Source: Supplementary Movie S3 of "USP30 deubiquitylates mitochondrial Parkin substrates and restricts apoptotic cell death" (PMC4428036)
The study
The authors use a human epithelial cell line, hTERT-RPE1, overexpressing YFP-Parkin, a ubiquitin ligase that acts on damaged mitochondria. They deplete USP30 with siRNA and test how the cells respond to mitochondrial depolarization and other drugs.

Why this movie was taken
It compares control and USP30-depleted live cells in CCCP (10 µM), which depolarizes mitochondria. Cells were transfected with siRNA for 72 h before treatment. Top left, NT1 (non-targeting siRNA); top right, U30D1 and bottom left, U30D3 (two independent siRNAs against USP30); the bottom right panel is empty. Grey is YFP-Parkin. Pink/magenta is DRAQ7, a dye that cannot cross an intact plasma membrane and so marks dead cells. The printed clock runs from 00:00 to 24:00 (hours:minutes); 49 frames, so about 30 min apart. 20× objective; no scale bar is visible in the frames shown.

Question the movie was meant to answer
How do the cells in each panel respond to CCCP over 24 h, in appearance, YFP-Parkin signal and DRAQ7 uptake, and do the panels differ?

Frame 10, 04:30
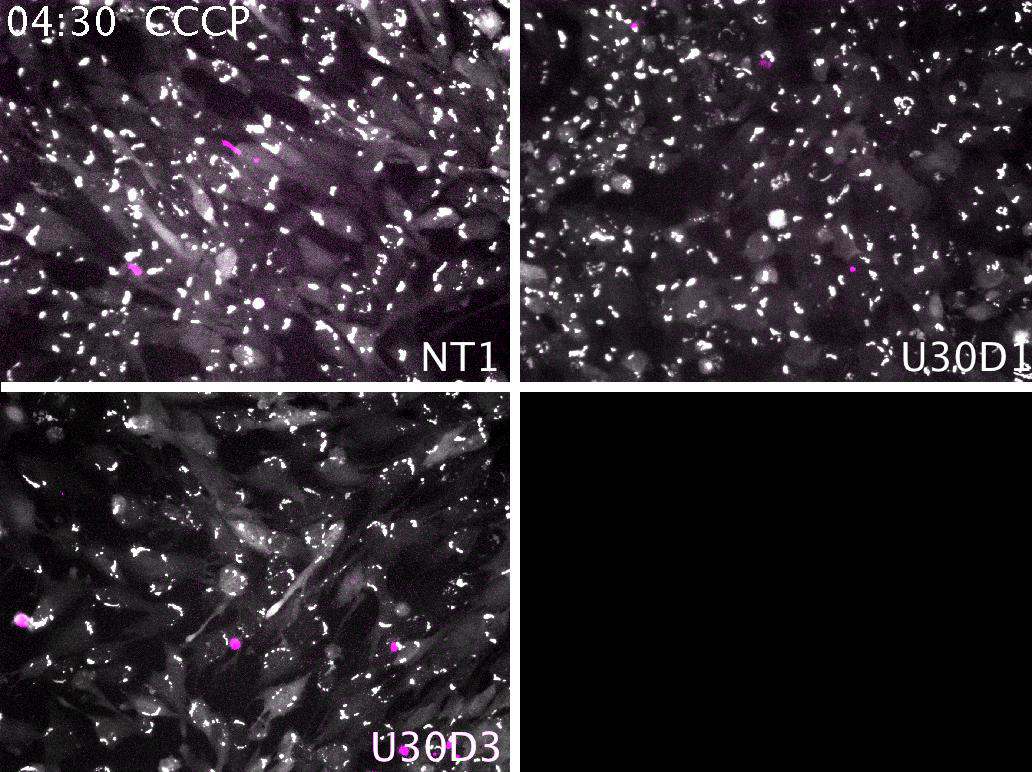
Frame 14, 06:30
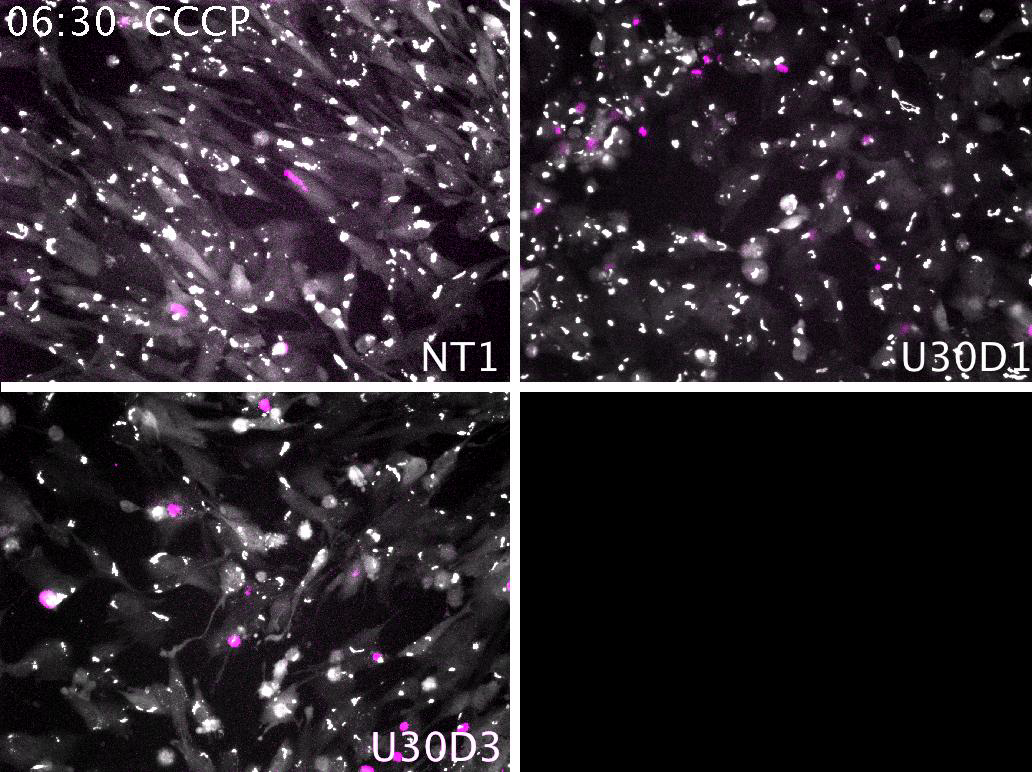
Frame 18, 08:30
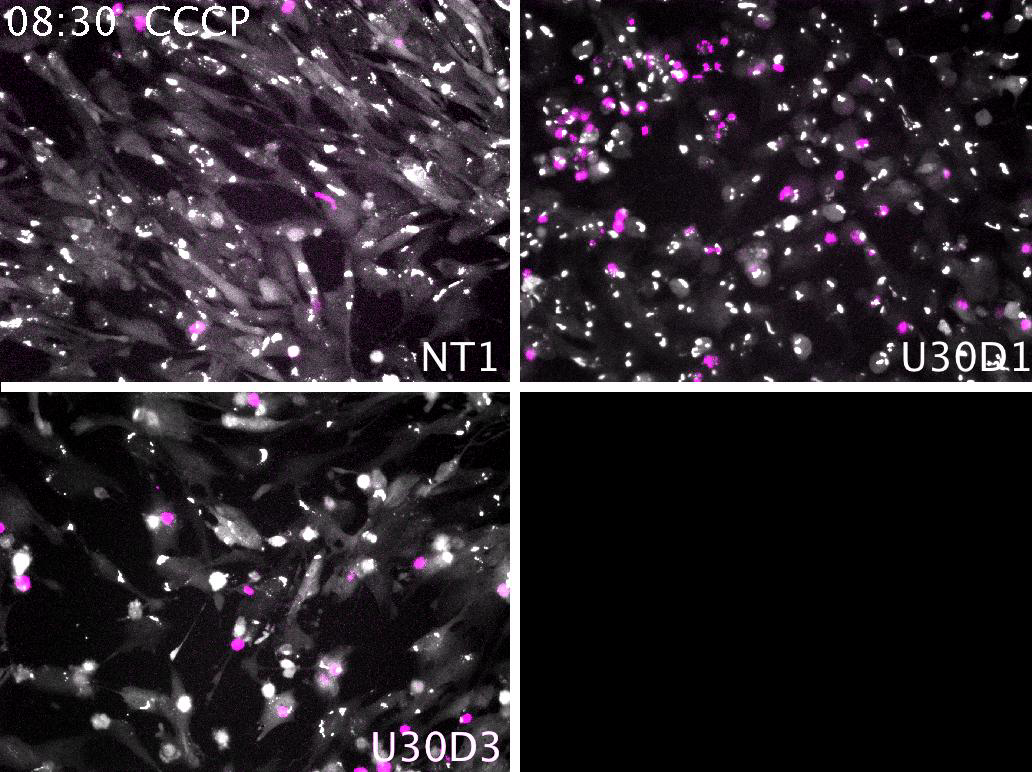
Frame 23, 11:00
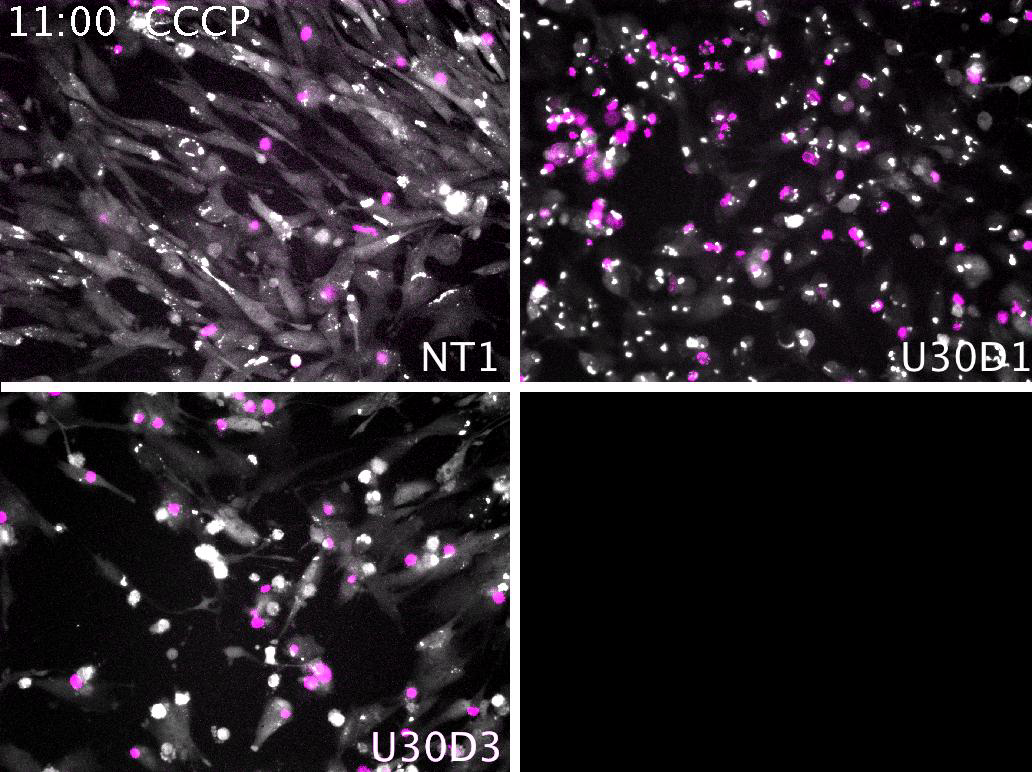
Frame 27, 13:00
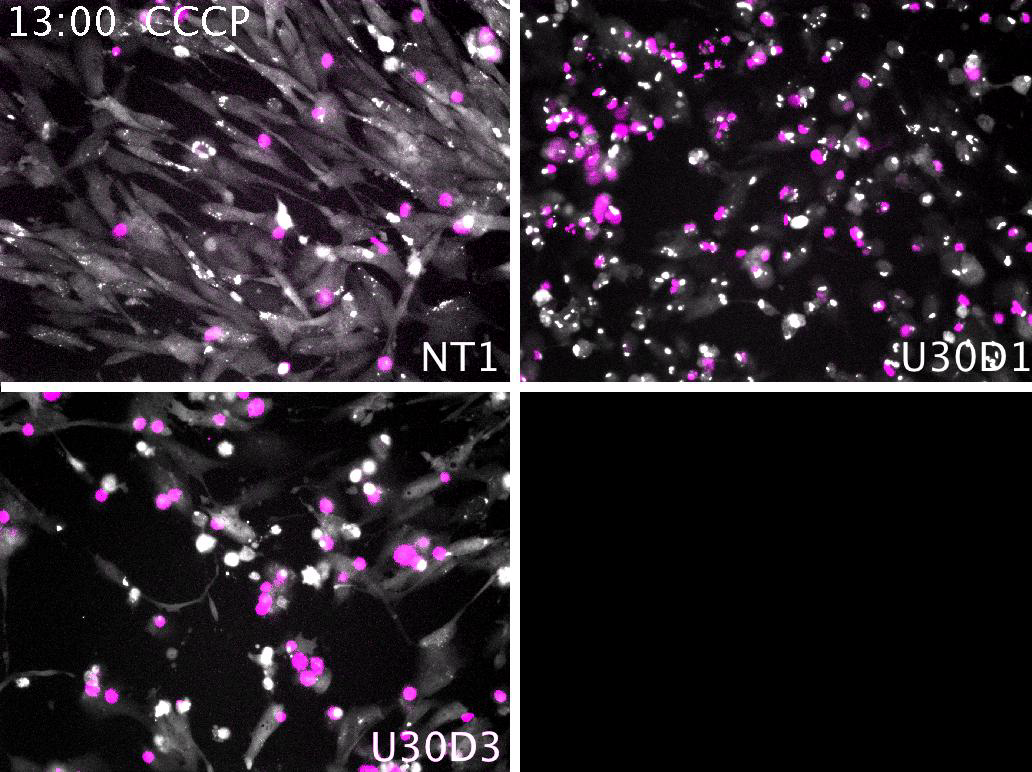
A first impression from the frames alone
U30D1 cells freeze with their Parkin clumps in place, many hours before DRAQ7 enters them. Seen: after the retraction at about 05:00-06:30, U30D1 Parkin clumps and cell bodies keep nearly fixed positions to 24:00. Dye then enters these dim, shrunken cells over many hours, with a large share after 13:00. NT1 cells and U30D3 survivors keep crawling over the same period. Inference: cells lose motility and clump remodelling together early, perhaps through ATP collapse or early apoptotic commitment, and membranes fail later at varied times. The two waves of dye entry may then be two rupture times of cells that arrested together, not two waves of death. DRAQ7 curves would misplace the time of death.

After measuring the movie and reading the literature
Some late-dying USP30-depleted cells stop moving first
In one field of USP30-depleted cells under CCCP, 21 of 51 cells that die late had kept still, with their Parkin-marked mitochondrial clumps in place, for at least five hours before a death dye entered, whereas none of the 39 early-dying cells had done so.

What could not be tested comes first. There is no ATP, caspase or potential readout, no second U30D1+CCCP field, and the second siRNA, D3, mostly fails to reproduce the effect. The first reader's claim, that U30D1 cells freeze together at about 5-6.5 h and later rupture in two waves, is not right as stated.

U30D1 does become unusually still. Clumps re-found within 2 px after 30 min rise from 0.11 at f10 to 0.63 at f22 and 0.89 at f48; NT1 reaches 0.30 and D3 stays at 0.13-0.35. Drift does not cause this, and corpses alone do not: 44/59 DRAQ7-negative U30D1 clumps at f26 had been still for 5 h, against 13/51 in D3 and 14/161 in NT1. The slowing is gradual.

Aligning cells to their own dye entry separates two behaviours. None of 39 early entrants was still for 3 h beforehand, and half still moved >3 px in the last interval. Among 51 late entrants, 21 were still for >=5 h, including 9 of the 13 latest. The same rule gives 0/14 in NT1, 0/28 in the independent S1 control and 6/39 in D3. The fraction is uncertain: a stricter fixed-place test gives 10/51, texture correlation 34/51, and my unblinded scoring about a third, with about 16 of 28 cells contracting or moving within 2-3 h of dye.

The cause is untested. Movie S2 cells in CCCP+epoxomicin, which also keep clumps, are still for >=5 h before dye in 35/90, stay elongated and have no PARP cleavage at 8 h. Stillness with clumps is thus not proof of early apoptosis. Failing energy supply is plausible. Secondary necrosis remains possible, since Fig 1D shows annexin V hours before DRAQ7 and PARP is cleaved by 4 h. An oligo-specific effect is also live: Supplementary Fig S3C shows MIRO1 mRNA at about half in D1 but not D3, although MIRO protein is similar and lost in CCCP in all arms.

The source paper does not plot motility in the figures I opened. It counts death at 12 h, before the late cells here enter. That membranes fail after metabolic death is known (PMC10657445), and CCCP causes swelling death in YFP-Parkin HeLa cells (PMC13743760). What is left is small: in one U30D1 field, a subset of late deaths follows hours of stillness and early deaths do not. Repeating with D1, D3, rescue, and ATP and caspase sensors would settle it.

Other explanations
A. First reader's: cells arrest together and rupture in two waves. Against: 0/39 early cells quiet >=3 h; spread stop times. About 5-10% as stated.
B. Still late cells are already apoptotic, DRAQ7 reports secondary necrosis. For: annexin V is widespread at 8 h with few DRAQ7 cells (Fig 1D), PARP cleavage at 4 h in D1 and D3 (Fig 3A; S3E). Against: about 16 of 28 late cells contract, round or bleb only shortly before dye; D3 has the same PARP cleavage without the same stillness. About 25% for the still subset.
C. D1-specific or off-target effect, or poor attachment. For: D3 6/39 versus D1 25/109; D1 cells look different at 00:00; Supplementary Fig S3C shows MIRO1 (mitochondrial transport adaptor) mRNA at about half in D1 but not D3, although USP30 is depleted by both. Against: MIRO protein is similar in D1 and D3 (S3A,B) and falls in CCCP in all arms (S3E). About 30%, and could combine with others.
D. Tracking artefact from saturated clumps beside static corpses. For: measures disagree, 10 to 34 of 51. Against: same rule gives 0/14 and 0/28 in controls, and DRAQ7-negative and isolated-cell tests retain stillness. Corpses drift in NT1, so controls do not fully match D1. It inflates the count; about 10% as full cause.
E. Slow dye ramp: baseline to plateau in about 2-3 frames in both waves. <5%.

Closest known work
Nearest: PMC4428036 itself (passages and figures opened): same cells; annexin V precedes DRAQ7 by hours. What is left: per-cell stillness before DRAQ7 and the early/late difference in U30D1.
PMC10657445 (passages opened): ATP loss is independent of NINJ1/GSDME, so membrane permeabilization follows metabolic death; no Parkin, no motility.
PMC5682879 (passages opened): pyroptotic macrophages stop moving at dye entry; like our early wave, unlike the still late subset.
PMC13743760 (passages opened): CCCP causes caspase-3/GSDME swelling death in HeLa YFP-Parkin, PI uptake rising from 6-9 h to 24 h; no stillness timing in the passages read.
PMC8289853 (passages opened): impermeant dyes enter dying cells at different times.
PMC8720079 and PMC12697764: search results only, not opened.

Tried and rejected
Frame differencing (confounded by brightness). Drift as cause. Slow dye ramp. Corpses alone. S2 DMSO as an independent control: same field as NT1. Common arrest followed by two ruptures: rejected for the early wave. Strict fixed-place test gave only 10/51, so the claim was narrowed from "late cells" to a subset. Event detection misses overlapping nuclei (only 14-17 NT1 events), so control counts are small.

